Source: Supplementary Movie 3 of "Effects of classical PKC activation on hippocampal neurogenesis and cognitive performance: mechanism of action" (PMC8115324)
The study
The authors test ER272, a plant-derived 12-deoxyphorbol diterpene, on neurogenesis and memory in mice, and use cultured cells to study how it acts, including whether it affects release of growth factors from their membrane-bound precursors.

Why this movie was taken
It belongs to the time-lapse experiments on neuregulin-1. Serum-starved human HEK293T cells express mCherry-NRG1-GFP, a membrane-bound pro-neuregulin-1 with mCherry in its N-terminal part (the part that can be shed) and GFP at its C-terminal end. Colours are not the raw fluorescence: they code the mCherry/GFP ratio on a red-to-blue scale, in intensity-modulated display. The ratio compares the N-terminal part with the C-terminal part. The matching figure covers 180 min. The caption does not give the treatment; by file order this is probably the diluent (vehicle) control and Movie 4 the ER272 (5 µM) cells, but this is unsure. Single panel; no clock or scale bar is visible in the frames supplied, and the frame interval is not stated.

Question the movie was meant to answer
Does the mCherry/GFP ratio in these cells change during the recording, and if so, when and where?

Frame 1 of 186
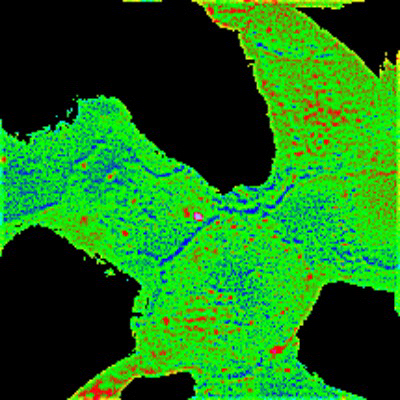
These HEK293T cells make pro-neuregulin-1, a transmembrane precursor that normally travels through the ER and Golgi to the plasma membrane; a closely similar probe sits mainly at the surface of these cells [PMC4929465]. There, from other work, ADAM-family proteases and BACE1 can cut its stalk, freeing an N-terminal fragment that activates ErbB receptors. Here that part carries mCherry while GFP stays on the cell-retained C-terminal end, so shedding followed by loss of the fragment should lower the mCherry/GFP ratio. Serum starvation lowers background growth-factor stimulation, and the recording asks whether cleavage rises over time, or stays basal if this is the vehicle control.

At the start, several flattened cells touch one another around cell-free gaps, and most of their area holds an intermediate ratio, so both ends of the precursor are present together. Thin low-ratio lines run along apparent cell–cell contacts. They need not mark shedding: cell margins facing one way read lower than those facing the opposite way, as a small offset between the two channels would produce. Scattered high-ratio puncta and streaks, dense in the upper-right cell, are probably partly endosomes or lysosomes; in the similar probe, mCherry-only dots are late-endosomal compartments whose acidity quenches GFP [PMC4929465]. The leftmost cell sits lower overall. One frame cannot separate basal shedding from differences in trafficking, pH or fluorophore maturation; it sets the baseline.

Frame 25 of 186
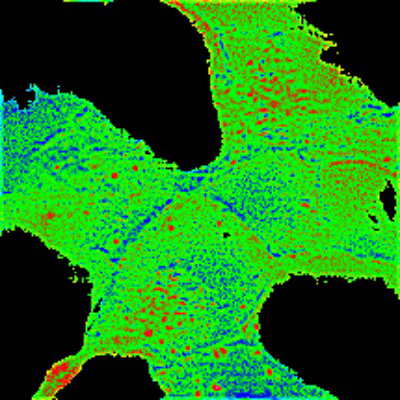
The cells are holding their precursor balance while they remodel their edges and contacts. Most of their area keeps the intermediate mCherry/GFP ratio, so there is no sign of a widespread burst of shedding; slow cleavage matched by new synthesis would look the same. One exception is the left cell, whose outer corner turns steadily lower.

Between about frames 15 and 20 a large, off-scale, high-ratio body sweeps past the margin of the upper cell and is gone by frame 21. It enters and leaves within minutes, so it is probably a detached cell or fragment drifting above the layer. The whole field also reads higher in single frames (19 and 22), then returns; cells could not rebuild and lose N-terminus that fast, so these are not shedding events.

Beside the contact between the lower-central and right-hand cells, a signal-free gap opens, widens, vanishes, reappears and closes again. Because it can disappear from one frame to the next, local signal crossing the display threshold is likelier than a sheet tearing and respreading. A smaller gap opens near the right edge from about frame 9 and persists.

The broad low-ratio lines at the central junction become thinner and more broken, while a high-ratio arc appears in the right-hand cell, so membrane rearrangement or slight channel mismatch fits better than fixed shedding lines. Puncta change position and more rounded ones appear in the lower cells, consistent with ongoing vesicle traffic.

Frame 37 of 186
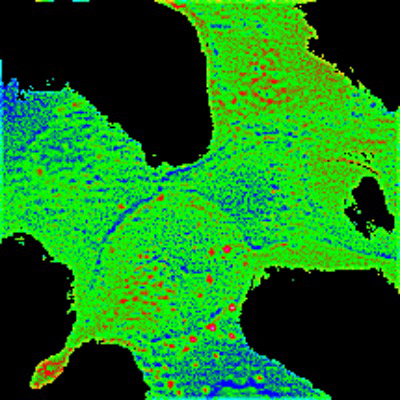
The bottom cell starts to part from its neighbours: its mCherry/GFP ratio falls steadily over this interval, in its general cytoplasm as well as in a low-ratio band that broadens into a branched arch. The lower-central cell holds its ratio, so this is no shared fall. Net loss of the NRG1 N-terminus from the bottom cell's surface could do it, but so could less export of new precursor, or background weighing more in thin, weakly labelled cytoplasm. The left cell's outer corner also falls further.

The lower-central cell draws its long, high-ratio process back into a bulb on a thin neck. For two frames the neck has no visible signal and the bulb looks cut off, then the link returns; probably the neck had only thinned below detection. By the end the bulb's free tip is in view.

In the right-hand cell the small gap opens quickly early on, then stays open with a ragged, changing edge. The gap in the lower-central cell reopens and closes again, so signal there is probably close to the display threshold.

High-ratio puncta gather near the free right margin of the lower-central cell, some now very high, and later lie more dispersed. Probably these are endosomes or lysosomes carrying mCherry while acid dims GFP. The left junction's low-ratio line becomes a continuous arc with a high-ratio border beside it, favouring membrane displacement or channel mismatch over shedding.

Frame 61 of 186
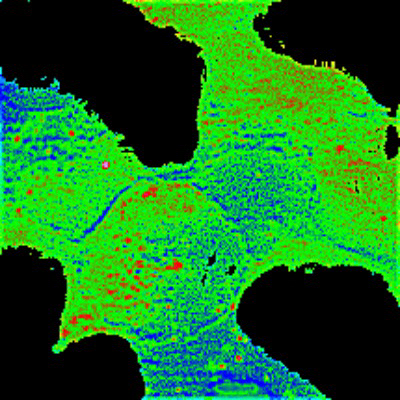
The bottom cell's mCherry/GFP ratio keeps falling, while much of the lower-central and right-hand cells stays intermediate or above. A lasting, single-cell decline is what net loss of the NRG1 N-terminus in that cell would give, although reduced precursor export or weak signal fits too. Its low-ratio band borders an elongated intermediate area, so the band itself is more likely a structural boundary, such as a perinuclear edge or an overlapping cell, than a shedding site.

Differences between other regions sharpen as well. A low-ratio area right of the central junction becomes more distinct and briefly acquires a straight border against higher-ratio cytoplasm, suggesting two overlapping or adjoining cells. The lower-central cell splits: its right half drifts lower while its left half rises slightly, which points to redistribution inside the cell better than to shedding over its whole surface.

The right-hand sheet, after a brief widening, closes its gap, leaving only small slits; another gap opens at its far margin. The lower-central cell shortens its bulbous left process into a blunt corner, probably by actomyosin contraction, and high-ratio material now lies at the corner. High-ratio puncta also collect beneath its upper-left contact, consistent with endosome or lysosome redistribution.

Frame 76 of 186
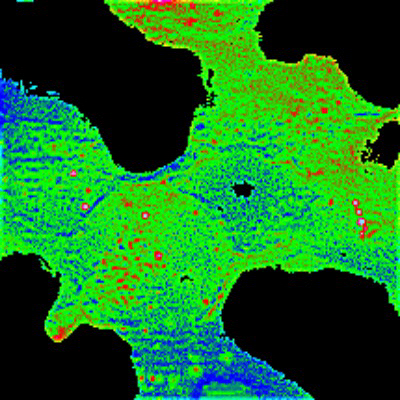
The cells still show no shared loss of the NRG1 N-terminus. The bottom cell's decline pauses at its new low level instead of reversing, and the right half of the lower-central cell stays low, with at most a slight recovery. The right-hand cell's lower flank, beside the cell-free gap, has begun to fall while its outer region holds steady, so a ratio gradient is forming inside one cell. Local shedding could do this, but a thinning flank with weak signal is as likely.

The low-ratio area right of the central junction persists, and a signal-free hole appears in it abruptly at the end. Signal there is evidently weak; the area may overlie a nucleus, which excludes this membrane protein.

The right-hand cell gathers very high-ratio puncta into a short chain that persists, probably endosomes or lysosomes clustering, perhaps along microtubules. Its far-margin gap nearly closes, then reopens wider. The left cell's ragged edge retracts into a smooth concave arc, as expected under contractile tension, while the lower-central cell re-extends its blunt corner into a rounded process with a high-ratio tip, reversing its shortening.

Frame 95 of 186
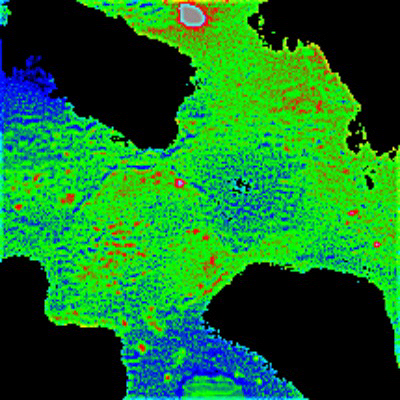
The cells still show no shared fall in the ratio of NRG1 N- to C-terminus; changes are local and go in opposite directions. The bottom cell resumes its decline, now sustained for about 70 min, which makes lasting net N-terminus loss or reduced precursor export there more credible than a passing fluctuation. The lower-central cell's right half instead climbs back to an intermediate ratio by about frame 85, so its earlier drift was reversible, fitting changing thickness or trafficking.

The upper cell acquires an off-scale, high-ratio body that first appears at its edge of view and, after an early dip, enlarges. This is too large for one ordinary endosome; a swollen lysosome or vesicle cluster is possible, as is a fluorescent fragment lying on the cell.

The left cell throws a ragged, very low-ratio sheet into the cell-free space within a few frames and then partly withdraws it. Local N-terminus loss could explain its ratio, and in this kind of probe phorbol-driven shedding is strongest in ruffling protrusions [PMC4929465], but signal here is weak, so background can skew it. Nearby, cell edges advance into the concave gap, reversing the earlier retraction.

The right-hand cell loses its thin marginal bridge and pulls back, opening its gap to the outside. Its puncta chain disperses, so clustering was transient. The lower-central cell shortens its process again. The central hole closes and reopens repeatedly, sometimes between consecutive frames, supporting weak signal rather than tearing.

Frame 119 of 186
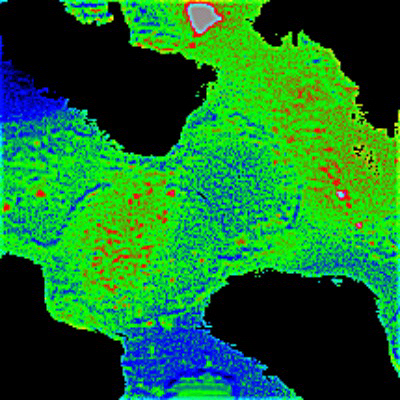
The bottom cell's mCherry/GFP ratio drops further, and the low signal becomes more uniform, ending sharply at the lower-central cell. This makes sustained net loss of the NRG1 N-terminus there more plausible, although weak signal or a change in trafficking could also explain it. The left cell's outer sheet also turns distinctly lower and gains a sharp inner border, and the right-hand cell's lower flank falls. The population still does not fall together: the right-hand cell's outer region shifts modestly higher and again gathers very high-ratio puncta into a chain. The lasting declines therefore favour thin peripheral cytoplasm, where surface precursor makes up much of the signal but background also weighs most.

The lower-central cell first collects puncta near its right margin, then loses that cluster as its high-ratio signal concentrates in the rounded interior and its right half falls again, probably by endosome or lysosome transport. The central hole flickers open and shut, is widest at frame 107 and gone in the next, then stays closed, while an arc comes to border the persistent low-ratio area, fitting a nucleus or cell overlap.

The upper cell withdraws its left sheet, leaving a separate patch, and its neck narrows; the right-hand margin respreads. The off-scale body persists but changes from oval to angular, making rigid debris less likely.

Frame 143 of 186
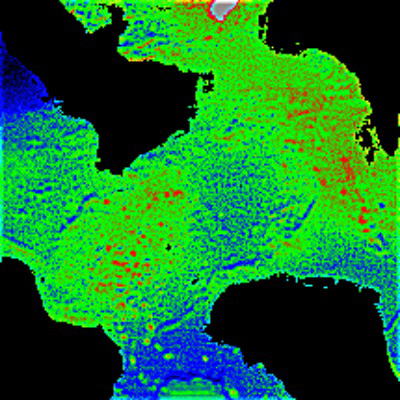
The bottom cell's mCherry/GFP ratio falls further, so its decline is progressive as well as lasting, but no wave of N-terminus loss sweeps through its neighbours. More discrete, rounded, higher-ratio puncta now stand out against its low-ratio cytoplasm. Probably these are endosomes or lysosomes, with acid-dimmed GFP or retained mCherry; if so, the cell is low in N-terminus at its surface and thin regions but not in these compartments. The right-hand cell becomes more polarised: its outer region stays comparatively high, its puncta chain losing its brightest-ratio members yet persisting as a line, while its lower flank drops to a clearly low ratio.

The left cell and its central neighbours draw apart: late in the interval the concave edge between them deepens into a notch, as expected if contractile tension peels a contact open. The left cell's very low-ratio sheet keeps about the same area but its signal fades, supporting a thin, weakly labelled lamella over a shedding site. Elsewhere the upper cell respreads toward its separate patch, while the right margin's gap opens into a deep cleft.

The off-scale body slides toward the edge of view and is cut off there, so its smaller visible area does not show that it dissolves.

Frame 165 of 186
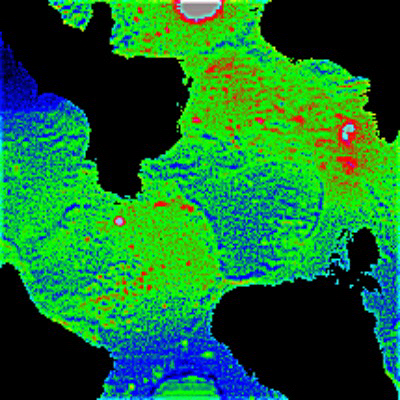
The right-hand cell concentrates its highest-ratio compartments instead of losing N-terminus there. Its puncta chain, which had lost its brightest members, becomes a line of off-scale beads from about frame 145, condenses into one elongated body by about 152, then a compact spot, and finally splits into a hooked spot and a separate cluster. Endosomes or lysosomes probably gather and perhaps fuse, with acid-dimmed GFP, though dense packing without fusion would look similar. Cytoplasm toward the upper cell also shifts higher. In frame 160 alone, an off-scale, high-ratio haze covers the margin of the upper and right-hand cells and is gone in the next; it is probably an unattached body drifting past, not a response of the cells.

The bottom cell levels off at its low ratio, and the right-hand cell's lower flank stays low too, so sustained low ratio is confined to the bottom cell and thin margins.

The left–central contact keeps parting: small gaps open ahead of the notch and join it, as expected under tension. Later the low-ratio sheet near the lower-right margin breaks into strands around a hole; thinness there could bias its ratio. Curved borders now enclose the central low-ratio area, fitting a nucleus or rounded overlapping cell. The upper cell's off-scale body remains partly visible at the edge of view.

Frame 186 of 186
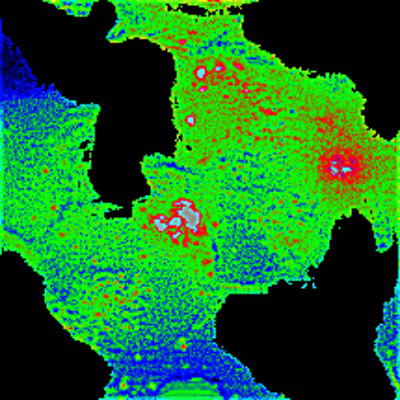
The lower-central and right-hand cells gather their high-ratio compartments into compact hubs. In the lower-central cell, puncta line up beside the low-ratio area's border from about frame 174 and condense within some 10 min into an off-scale body, which ends as a lobed cluster. Meanwhile its rounded interior drops from slightly above to slightly below the intermediate ratio, as if high-ratio material had moved into the hub. The right-hand cell brings its two spots together into one focus with a diffuse halo, and the upper cell gains a few very high-ratio spots near its free margin. Endosomes or lysosomes probably travel along microtubules toward the centrosome; amino-acid starvation draws lysosomes to the perinuclear region in other cells [PMC12849086], but whether the serum withdrawal used here does so is a guess. Golgi or aggregated precursor is possible. The split I reported in the right-hand cell was transient, and because the hubs are off-scale, packing cannot be told from fusion.

The left–central notch suddenly extends as a deep cleft at frames 181–182, splitting the lower-central cell's upper part from its left side, then closes almost at once except for small holes. So rapid a return suggests a very thin sheet crossing the display threshold more than a full tear and repair.

The central low-ratio area contracts and its right border fades, making a fixed shedding site unlikely. The sheet near the lower-right margin withdraws, and slits open along the left cell's edge. The bottom cell stays low, so the movie ends with redistribution and one candidate cell, but no shared N-terminus loss.

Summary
HEK293T cells make pro-neuregulin-1 and carry it to the surface, where, from other work, proteases can release its N-terminus. I read high and low ratio by analogy with a similar probe, in which phorbol-ester shedding moves cells toward the low end of such a display [PMC4929465]. The same kind of assay elsewhere took one image per minute [PMC7176668], and 186 frames fit the figure's 180 min, so one frame is probably about 1 min.

Most cell area keeps an intermediate ratio, so precursor supply and N-terminus loss stay roughly balanced. The bottom cell departs from this: its sustained fall starts at about frame 23, is clear by 37, continues to about 150 and then levels off low. The left cell's outer corner falls from the start and becomes a very low, weakly labelled sheet by 95–119. The right-hand cell's lower flank falls from about frame 55–60 to 150, while its outer region rises by 119. Late on, high-ratio compartments, probably endosomes or lysosomes, gather into hubs: in the right-hand cell from about frame 145, in the lower-central cell from about 174. Meanwhile the cells keep respreading and retracting, and the left–central contact parts into a deep notch. Brief off-scale bodies (frames 15–20 and 160) are probably unattached material drifting past.

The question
Partly answered. The ratio changes locally, without a shared, synchronous fall. Lasting decreases occur in the bottom cell (compare frames 25, 37, 95 and 143), the left cell's thin sheet and the right-hand cell's lower flank (61, 119, 143). Increases are the upper cell's off-scale body (79 onward), the right-hand cell's outer region (119) and the late hubs (186). The central low-ratio area varies and contracts by 186, so it is no fixed shedding site. Low-ratio area grows from about one sixth to just over a third of the cell area; in Movie 4 it grows from about a quarter to four fifths and involves both cells. If both use the same scale and Movie 4 is ER272, Movie 3 fits the vehicle control. Cells given only solvent kept a steady ratio in the earlier probe study [PMC4929465], so the bottom cell's fall is unexpected for basal cleavage. Ratio alone cannot separate shedding from changes in trafficking, pH, thickness or background; that needs the separate channels and the treatment time.

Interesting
First, compartments with a very high ratio condense into compact hubs (152, 186). Probably endosomes or lysosomes gather near the centrosome, with acid dimming GFP; in the similar probe, blocking acidification with bafilomycin removed mCherry-only dots and restored GFP in late-endosomal vacuoles [PMC4929465]. Aggregated precursor remains possible. My confidence is fairly high for clustering, moderate for acidic compartments and low for the centrosome. LAMP1 and pericentrin markers, nocodazole and bafilomycin would test it.

Second, the bottom cell turns low while its neighbours mostly do not, and keeps discrete higher-ratio puncta and an intermediate oval area (37–186). It may shed more from its surface, or export less new precursor; the oval could be a perinuclear region or an overlapping cell. That one cell falls while others do not argues against uniform bleaching. Confidence in the fall is high, in its cause low. An ADAM/BACE1 inhibitor, a cleavage-resistant mutant and surface staining of the N-terminus would discriminate.

Third, the left–central edge deepens into a notch (138–186) while cells spread elsewhere, suggesting contractile tension peeling a contact open. A deeper cleft at 181–182 closes almost at once, so part of the parting is thin signal crossing the display threshold. I am fairly sure of the separation, less of the cause. Blebbistatin with a junction marker, and untransfected starved cells, would test tension and any neuregulin dependence.

